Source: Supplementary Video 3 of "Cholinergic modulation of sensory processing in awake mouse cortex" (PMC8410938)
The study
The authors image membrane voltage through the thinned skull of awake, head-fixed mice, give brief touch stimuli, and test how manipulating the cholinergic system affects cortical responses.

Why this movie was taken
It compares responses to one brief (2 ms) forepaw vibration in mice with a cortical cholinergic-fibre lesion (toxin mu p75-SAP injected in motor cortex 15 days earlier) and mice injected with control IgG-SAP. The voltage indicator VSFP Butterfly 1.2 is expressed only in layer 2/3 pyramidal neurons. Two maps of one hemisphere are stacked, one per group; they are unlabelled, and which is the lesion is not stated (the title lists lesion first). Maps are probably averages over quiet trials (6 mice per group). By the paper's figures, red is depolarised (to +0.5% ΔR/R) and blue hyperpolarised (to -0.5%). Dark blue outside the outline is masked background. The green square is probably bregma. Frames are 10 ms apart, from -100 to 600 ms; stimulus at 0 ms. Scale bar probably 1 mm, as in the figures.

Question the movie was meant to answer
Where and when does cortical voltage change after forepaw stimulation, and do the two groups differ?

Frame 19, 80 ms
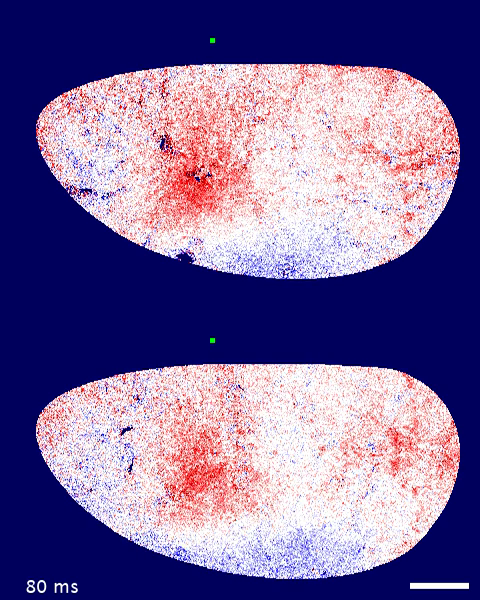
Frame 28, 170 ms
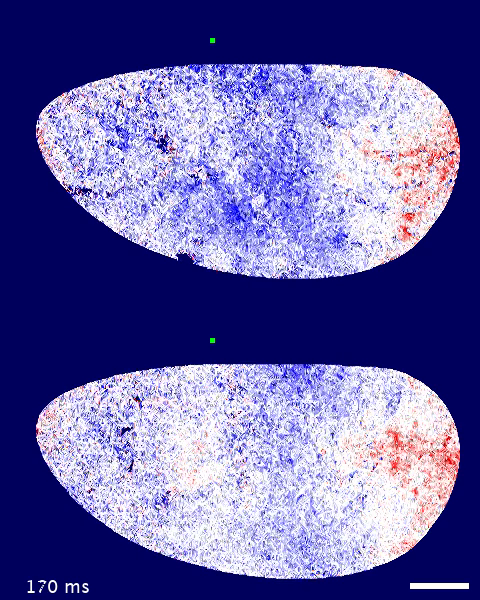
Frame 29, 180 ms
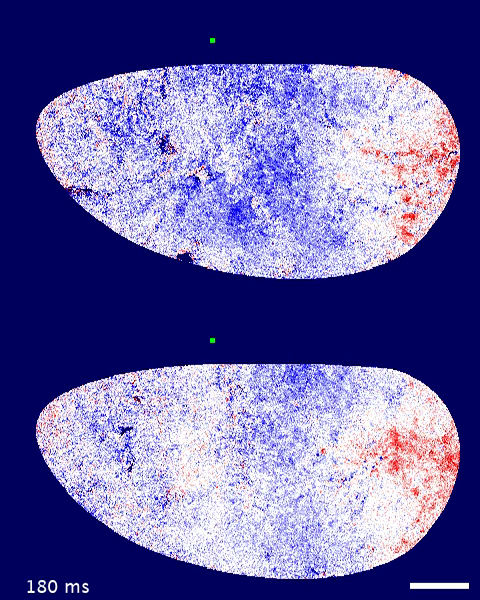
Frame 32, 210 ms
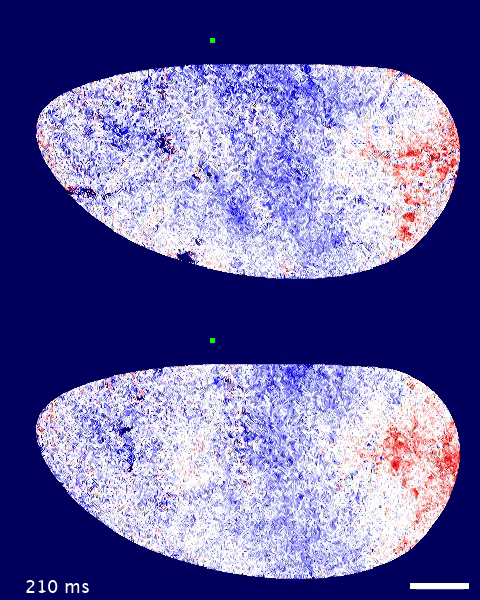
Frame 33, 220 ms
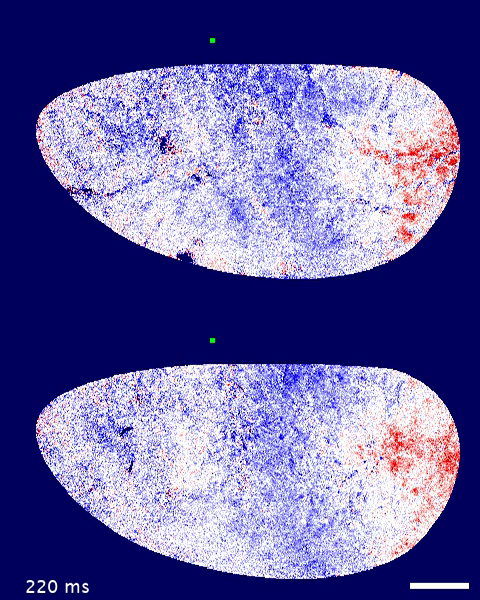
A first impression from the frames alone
Focal deep undershoot beside the forelimb area in one group only. From about 120-140 ms a compact, strongly hyperpolarised patch forms posterolateral to the former focus in the upper group (about -0.18% at 170 ms, against -0.03% in the lower) and fades by about 220 ms. The forelimb area also swings below baseline only in this group. It appears and fades within about 100 ms and is a separate spot, so it is less like the slow drift than the later band. Inference: stronger slow inhibition or deeper loss of recurrent drive at the forelimb-barrel border. Altered acetylcholine could plausibly change either, but group identity and variability are not shown. This window is the best place to look for a lesion effect.

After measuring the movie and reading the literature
Deeper post-touch voltage dip after acetylcholine-fibre loss
After a tap on the paw, the average map of mice that had lost acetylcholine fibres shows an extra dip in cortical voltage about 170 ms later, deepest at the edge of the forelimb area; the paper already reports this dip, and its sharp focus is strong in only about 2 of 6 mice.

First, the limits. The key test, the dip per animal at this spot, cannot be run: the movie is one pooled average per group and the paper prints single-mouse maps only as small pictures. The cause is untested here.

What is seen: touching the forepaw first depolarises the forelimb area in both groups. In the upper map the same tissue then swings below baseline, deepest near the forelimb-barrel border at about -0.17% against -0.04% below (150-190 ms). It starts near 100 ms, peaks at 170 ms and has recovered by about 250 ms, before a drift common to both maps. The spot is the deepest of 2,304 tested positions on quiet ground, although a cruder first scan put a vessel mark ahead of it. It is not an island: it is the centre of a broad transient of about 2 mm2, at or just inside the forelimb outline.

The paper identifies the upper map as the lesion and reports this dip: a transient hyperpolarisation near 180 ms, deeper in the forelimb area, not in the barrel field, and similar after scopolamine. Across forepaw maps the broad undershoot is in 2 of 2 cholinergic-manipulation averages and 0 of 3 comparison averages, which may share mice. The compact spot is in the lesion map alone; contrast at that place is about zero or positive in the other five maps, though noise in the scopolamine map could hide a shallow one.

Single mice narrow the claim. By eye, strong blue over or lateral to the forelimb area at 180 ms is in 2 of 6 lesioned mice, weak in 1, elsewhere in 2, and near absent in 1; one strong mouse gives 19 of 58 trials. None of 6 controls shows a strong one. Scopolamine mice are mixed, with two to four trials each. The published tests count trials, not animals. I infer that the sharp focus mostly reflects those two mice plus overlap with the normal lateral hyperpolarisation; this too is unproven.

Rivals: simple scaling is insufficient, as early peaks differ by 12% while the undershoot differs from -0.123 to -0.001, yet a within-map correlation of -0.36 speaks for some contribution. Lower arousal is open, since light anaesthesia adds such a phase. The authors' lost disinhibition fits nicotinic work in whisker cortex but was not tested here.

Verdict: a sound observation, already the paper's finding. What remains is the position of the deepest point and a warning about 2 of 6 mice.

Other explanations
1. A true fixed inhibitory focus at the forelimb-barrel border made by the lesion. For: deepest local minimum, tightly transient. Against: strong in about 2 of 6 lesioned mice; no spot in the scopolamine average (+0.009). Scopolamine individuals are mixed: 10227M and 16401M look blue laterally and 16409M blue near the forelimb area, but with 2-3 trials each. 0.15.
2. Vessel or noise artefact. For: vessel marks nearby; the first scan ranked one higher. Against: low baseline SD, no saturation, appears only after the stimulus. 0.05.
3. Scaling with the early peak. For: early peak larger in lesion (p = 0.0078); early peak and transient correlate across the upper map (r = -0.36). Against: peaks differ by 12% (0.272, 0.243) while the forelimb undershoot is -0.123 against -0.001; early against late level r = -0.06. As sole cause 0.1; some contribution is likely.
4. Lower arousal in some lesioned mice. For: light anaesthesia adds a hyperpolarising phase to voltage responses (PMC6086870), and the authors say arousal may matter. Against: quiet awake trials in both groups, but arousal was not measured in what I read. 0.25 as contributor.
5. Blood-volume or drift signal. For: drift in both maps after 250 ms. Against: recovery within about 80 ms of the minimum, and a ratio signal. 0.05.

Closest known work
PMC8410938 (opened; the source) is the nearest: same dip, groups and movie. Left as new: only the measured position and size of the deepest spot, and the note that it is strong in about 2 of 6 lesioned mice.
PMC6086870 (opened, keyword passages): whisker-evoked voltage imaging; a hyperpolarising phase in contralateral barrel cortex under light anaesthesia, not when awake. Differs in stimulus, indicator expression in all layers, and state rather than acetylcholine.
PMC7927912 (opened, keyword passages): whole-cell layer 2/3 recordings; late inhibition after whisker deflection is reduced during whisking, and mecamylamine prevents the reduction. Differs in receptor type, area and lack of maps.
PMC3400596 (not opened; abstract opening only): dye imaging of paw responses in anaesthetised rats, a lead only.

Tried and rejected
- Vessel artefact: mean-based scan put a vessel mark first; repeated with medians and baseline SD, the patch came first.
- Saturation: none in the patch at 180 ms.
- Frozen or repeated frames: none, smallest frame difference 11.7.
- Compact spot elsewhere: same scan in all six maps; no local dip at this place in the other five. Scopolamine map's own minima (-0.087 at x270, y139) are on noisy ground (baseline SD 0.078) and elsewhere; its baseline noise at the patch (0.095) means a shallow spot could be missed.
- Barrel-field core as the site of difference: alike in both maps (-0.089, -0.088% at 150-190 ms).
- Simple scaling with early peak: not enough.
- Could not run: leave-one-mouse-out average, per-animal statistics, arousal control, GABA-B block.

